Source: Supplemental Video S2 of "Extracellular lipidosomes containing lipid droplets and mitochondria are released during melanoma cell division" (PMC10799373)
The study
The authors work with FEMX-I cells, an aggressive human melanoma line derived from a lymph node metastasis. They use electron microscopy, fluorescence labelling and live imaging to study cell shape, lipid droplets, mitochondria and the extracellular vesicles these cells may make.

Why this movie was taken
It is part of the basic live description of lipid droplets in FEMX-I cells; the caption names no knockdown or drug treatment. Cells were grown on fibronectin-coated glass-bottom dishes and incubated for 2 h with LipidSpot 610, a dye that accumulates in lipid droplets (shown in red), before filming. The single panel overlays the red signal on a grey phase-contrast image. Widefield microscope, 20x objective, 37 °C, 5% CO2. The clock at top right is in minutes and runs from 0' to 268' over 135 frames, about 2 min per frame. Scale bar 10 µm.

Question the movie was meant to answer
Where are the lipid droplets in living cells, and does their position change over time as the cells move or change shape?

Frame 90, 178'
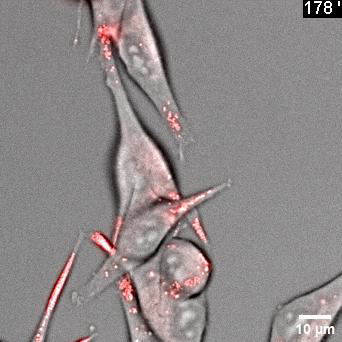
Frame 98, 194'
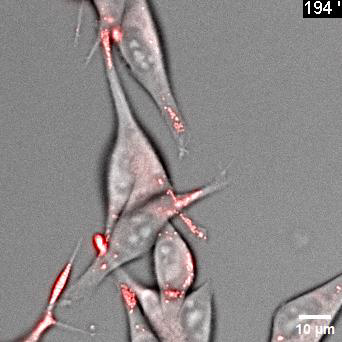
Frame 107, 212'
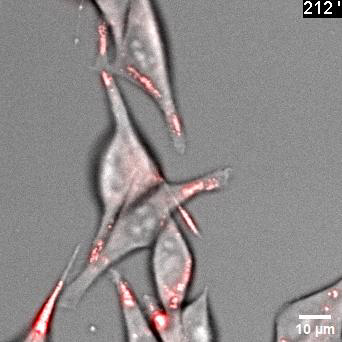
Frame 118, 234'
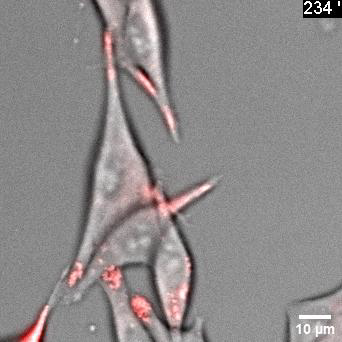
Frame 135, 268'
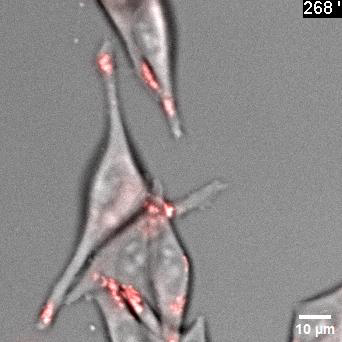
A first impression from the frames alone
Cells leave two beads on the substrate, one faintly LipidSpot-positive. Seen: a thin fibre beside the daughters carries a faintly LipidSpot-positive spot by about 176'. The fibre breaks into two beads by 200' and fades, and both beads remain to 268'. One slides about 4 µm toward the cells while the end bead stays put without resolved lipid signal. Known: migrasomes form as swellings of retraction fibres. Inference: these may be migrasome-like structures, and the different lipid signals suggest unequal cargo. The study asks about extracellular vesicles, so a possible origin seen live is useful. No identity marker is present.

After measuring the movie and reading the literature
One cell fibre thins into two linked beads
In one of one event followed, a thin fibre left beside a spreading melanoma cell thinned abruptly to a faint thread with a small bead at its tip and a second bead that had travelled about 12 µm along it toward the cell, the second weakly dye-positive for about 20 minutes.

First, what cannot be shown. The movie has no membrane, tetraspanin or perilipin label and no raw fluorescence channel, so neither a migrasome nor a lipid droplet can be identified. The claim that the fibre broke into two beads also failed its test: a faint thread still links them in the last frames, +4 to +5 grey levels where parallel control lines vary by 0.4-0.8. Release is therefore not shown.

What is seen concerns one fibre. A side process of a spreading daughter cell, with LipidSpot signal at frames 44-59, empties toward the cell and becomes a fine fibre free of the cell edge by about 124'. A bright spot near its tip at 172' then moves about 12 µm along it toward the cell and stops near 218'. Around 200' the fibre thins abruptly, from about +26 to +7 levels, and an end bead is resolved in the same step. That bead stays put to 268'. About 4 µm of the slide came before the thinning and 6 µm after.

Is the moving spot lipid-positive? Its red exceeds at least 99.9% of background boxes in 10 of 11 frames (89-99), and a neighbouring fibre has none at 5 of 5 frames. Against this, its red falls when it is brightest (Spearman -0.54, n=16), and in frame 97 it is almost colourless. From frame 106 its red merges with the cell edge. I put a real lipid droplet at 0.4. The end bead has no red in 34 of 34 frames, but many puncta inside cells also read zero in this compressed file, so unequal cargo is not established.

The best reading is ordinary beading of a retraction fibre, with cargo hauled along a persisting process nearly as good. In Video S11 all three processes of one CD133-deficient cell bead as it rounds for division, and the paper prints this in Fig. 10D. That cell differs in genotype and stage, so it supports beading of thin processes, not this event. The exact event appears in 0 of 5 other movies sampled.

The paper says that migrating cells formed no retraction fibres and no migrasomes. This fibre arose at a spreading daughter cell, so it adds to that statement more than it contradicts it. Fig. S3B, made from this movie, could not be displayed; only its legend was read. The nearest paper opened, PMC9950420, already shows puncta moving along retraction fibres and swelling. What is left is one native melanoma fibre with a weakly dye-positive moving bead: a modest lead that raw channels with perilipin and membrane labels could settle.

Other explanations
1. Small cargo (lipid droplet or vesicle) hauled toward the cell inside a persisting thin process, then stalled: 0.3; not exclusive with the best explanation. For: thread persists, lipid had withdrawn along the same process at frames 44-59. Against: stops and stays outside the cell for ~50 min.
2. Recoil of the fibre: 0.15. For: fastest motion is at and just after thinning. Against: ~4 µm of travel came before, with fibre beyond the spot.
3. Small lipidosome as in Fig. 4D: 0.1. For: same line, similar size, dye. Against: there the dye-positive body is the end left behind; here the end has no resolved dye.
4. Debris riding on the fibre: 0.07. For: a static dye-negative debris-like bead exists. Against: nothing at either final position beforehand.
5. Red on the mover is only compression or edge colour: 0.2. For: inverse relation with brightness, near zero at frame 97. Against: background and second-fibre controls in frames 89-99.

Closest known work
Nearest: PMC9950420 (opened, passages): small puncta move along retraction fibres, coalesce and bulge into swellings before tetraspanin-4 arrives; tension makes mobile pearls. Same: mobile bead on a thin fibre. Differs: membrane dye and tetraspanin, other cells, beads grow. PMC10799373 (source, opened): Fig. 10D beaded processes without droplets, Fig. 4D small droplet remnant. PMC9926842 (opened, passages): migrasomes on fibres made by membrane retraction of non-migrating MSCs, freed when fibres break down; no lipid droplet passage returned. Retractosome paper (cited in PMC9950420): not found or opened. Left as new: only a single native FEMX-I fibre on which a weakly LipidSpot-positive bead travels. Searches for lipid droplets on retraction fibres or in migrasomes gave no match in titles and openings.

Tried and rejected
Breakage into two free beads: rejected or at least not shown (thread +4 to +5 levels at the end). My first statement that about half the slide preceded the thinning: corrected to a third. Unequal lipid cargo: not established. Conflict with the authors' 'no retraction fibres': weakened, since they speak of migrating cells and print beaded retracting processes in Fig. 10D. Stage drift: rejected. Third bead at (92,327): no fibre origin seen, not counted. Red-versus-brightness comparison: against a purely fluorescent spot.

